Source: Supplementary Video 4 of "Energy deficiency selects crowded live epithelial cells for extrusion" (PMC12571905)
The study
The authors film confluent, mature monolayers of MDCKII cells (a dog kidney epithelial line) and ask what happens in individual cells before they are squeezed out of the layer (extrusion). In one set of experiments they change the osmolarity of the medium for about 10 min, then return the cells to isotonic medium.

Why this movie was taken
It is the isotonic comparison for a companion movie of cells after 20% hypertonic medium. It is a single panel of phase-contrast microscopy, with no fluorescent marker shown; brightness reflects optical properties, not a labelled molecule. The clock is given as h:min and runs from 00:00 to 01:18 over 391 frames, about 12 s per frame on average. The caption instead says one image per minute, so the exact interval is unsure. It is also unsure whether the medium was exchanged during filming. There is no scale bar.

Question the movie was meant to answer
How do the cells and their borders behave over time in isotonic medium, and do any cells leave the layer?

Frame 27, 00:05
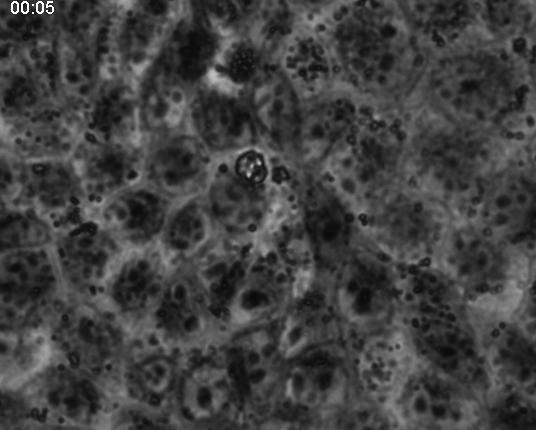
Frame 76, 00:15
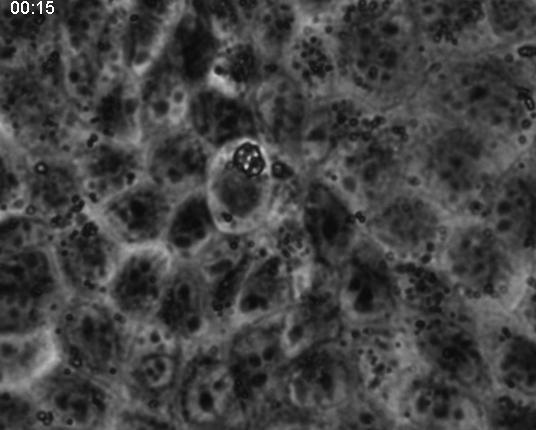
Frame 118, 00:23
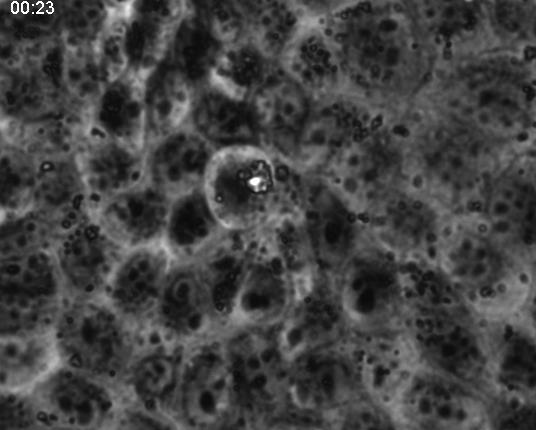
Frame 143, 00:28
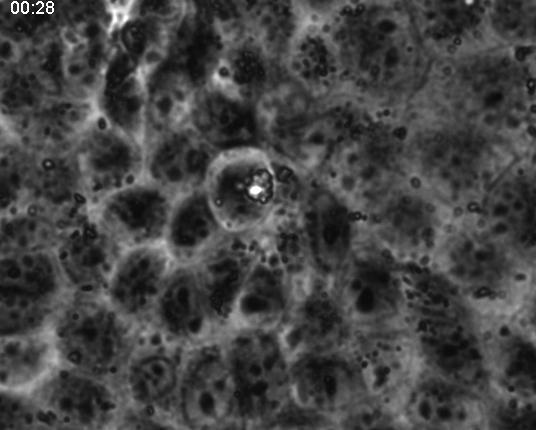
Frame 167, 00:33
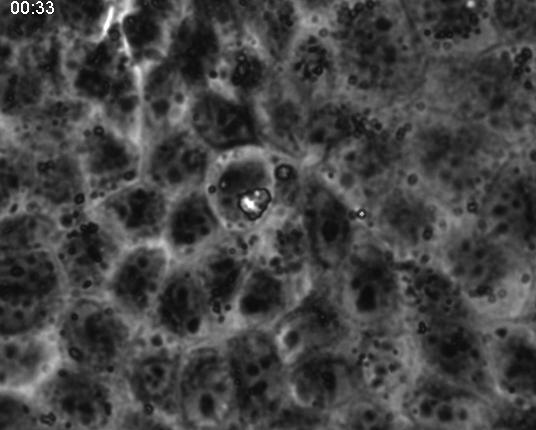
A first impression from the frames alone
A neighbour darkens before the dome rises and recovers as it collapses. Seen: this cell loses its own bright rim and becomes dark and angular between about 00:05 and 00:11. Its partner shows a full bright rim only by 00:13 to 00:15. A border on the dark cell's far side brightens over the same minutes. It stays dark for about 35 minutes, then becomes oval, paler and bright-rimmed between about 00:51 and 00:57, as the dome disappears. Inference: the two cells are reciprocally coupled. The neighbour may lose volume or gain height first and unload its partner, or the swelling partner may compress it. Because the neighbour changes first, simple squeezing by an already visible dome is a weaker explanation. This would also be a cell that darkens beside a partly bright border, recovers and is not extruded, in isotonic medium. Phase darkness alone cannot separate volume, height and density.

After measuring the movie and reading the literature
One cell darkens while its neighbour rounds up
In a resting kidney-cell sheet, one small cell turned dark and angular while the cell beside it rounded up for about 40 minutes, and paled again as that cell flattened; this was seen in one pair only, and the film cannot show which cell acted first or why.

What could not be tested comes first. There is one pair, in phase contrast, without a volume dye, depth or chromatin marker, and I did not time the two halves of the neighbour separately. Cause and mechanism are therefore open.

What is seen is that one small packed cell, next to a rounding cell in isotonic medium, darkens and recovers. After removal of the early drift its interior falls from about 41 to 20 grey levels between clock 00:05 and 00:16, stays low until about 00:48 and is back at about 38 by 00:57. None of 14 control discs falls as far, though one falls 15.7 levels without any dome. The field mean and fine sharpness are steady, so defocus is unlikely. The bright rim is lost only on the dome side; the far border brightens. The cell is not extruded.

The first reader's main inference was that the neighbour changes first. Timed by the dome's bright rim, it does, by about 3.4 min. But the rim is a late sign. The partner's interior rearranges at frames 39-55, with a four-frame correlation of 0.10 at frame 43, and its round outline is visible by frames 42-46. By then only about a third of the darkening had happened. An earlier step at frames 24-30 precedes this and slightly exceeds all controls, which counts against a purely passive neighbour; yet 28% of field positions show such a step at some time, and it falls within the drift period. The order is unresolved.

The partner then loses nuclear texture, rounds for about 36-38 min and flattens. That resembles mitotic rounding, but a dead-looking body covers it and no plate or pair of daughters is certain; swelling is a real alternative. My favoured reading, at about 0.55, is that the rounding cell presses on or optically shades this neighbour. Against it, 0 of 5 other cells around the dome darkened in step, so I do not claim that rounding cells darken neighbours in general.

The source paper does not describe this pair in what I opened: Figs. 1 and 3, Extended Data Figs. 1 and 2, parts of the text and the review file. Its pre-extrusion shrinkage brightens the whole border for about 6.5 min; here the change is one-sided and lasts about 39 min. PMC4696517 already reports that mitotic MDCK cells gain height and deform adjacent cells. What is left as new is one time course. Sampled frames of four other movies gave 0 of 4 repeats.

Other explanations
1. Neighbour leads, losing volume or gaining height (about 0.15). For: half-drop 17 frames before the rim, early step f24-30, other cells around the dome do not darken. Against: about two thirds of the darkening follows the partner's rearrangement; the early step is common in the field; the lag compares two differently defined signals. 
2. Phase halo or shade-off only, no real change in the neighbour (about 0.15; overlaps the favoured reading). For: phase only, loss on the dome side. Against: darkening is well under way before the bright dome rim, and the far border brightens. Decisive half-cell test not run. 
3. Aborted pre-extrusion shrinkage of the neighbour (about 0.08). For: dark cell, brighter far border, no extrusion. Against: one-sided, about 39 min against about 6.5 min, packed region while the paper's 8 of 750 non-extruding shrinkers were uncrowded. 
4. Coincidence of two independent changes (about 0.1). For: n = 1, one control disc falls 15.7 without a dome. Against: both onset and recovery match. 
5. Focus or drift alone (under 0.05): checks. 
Separate question, the cause of the dome: swelling or reaction to the dead body instead of mitosis (about 0.4). For: smooth grey remnant after f270, no clear daughters.

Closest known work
Nearest, opened at passages: PMC4696517, mitotic MDCK cells in a monolayer round up, gain height and mechanically deform adjacent cells. Same: cell line, confluent layer, rounding cell changing those beside it. Differs: confocal and micropillars. What is left as new is only a time course, in one pair, of phase darkening and recovery in one neighbour. PMC12571905 (opened): whole-border lightening before extrusion; differs in pattern, duration and outcome. Abstracts only: PMC7539203 (mitotic rounding deforms surrounding tissue), PMC5505699 (mitosis-driven entosis).

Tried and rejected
Contour areas of the neighbour: contour jumps to outer borders after f110, discarded. Cross-correlation as proof of order: broad peak, single event. Dip score at a fixed point: confounded by movement. Search for abrupt structural change in the main movie and Video 5: finds the dome cell (244,208, f42) as a positive control, but no second dome pair; candidate at upper right, f117-171, darkens without a dome; candidate in Video 6 does not round up. Not run: dome-side versus far-side timing inside the neighbour; full-rate search of Videos 2, 3 and 6.

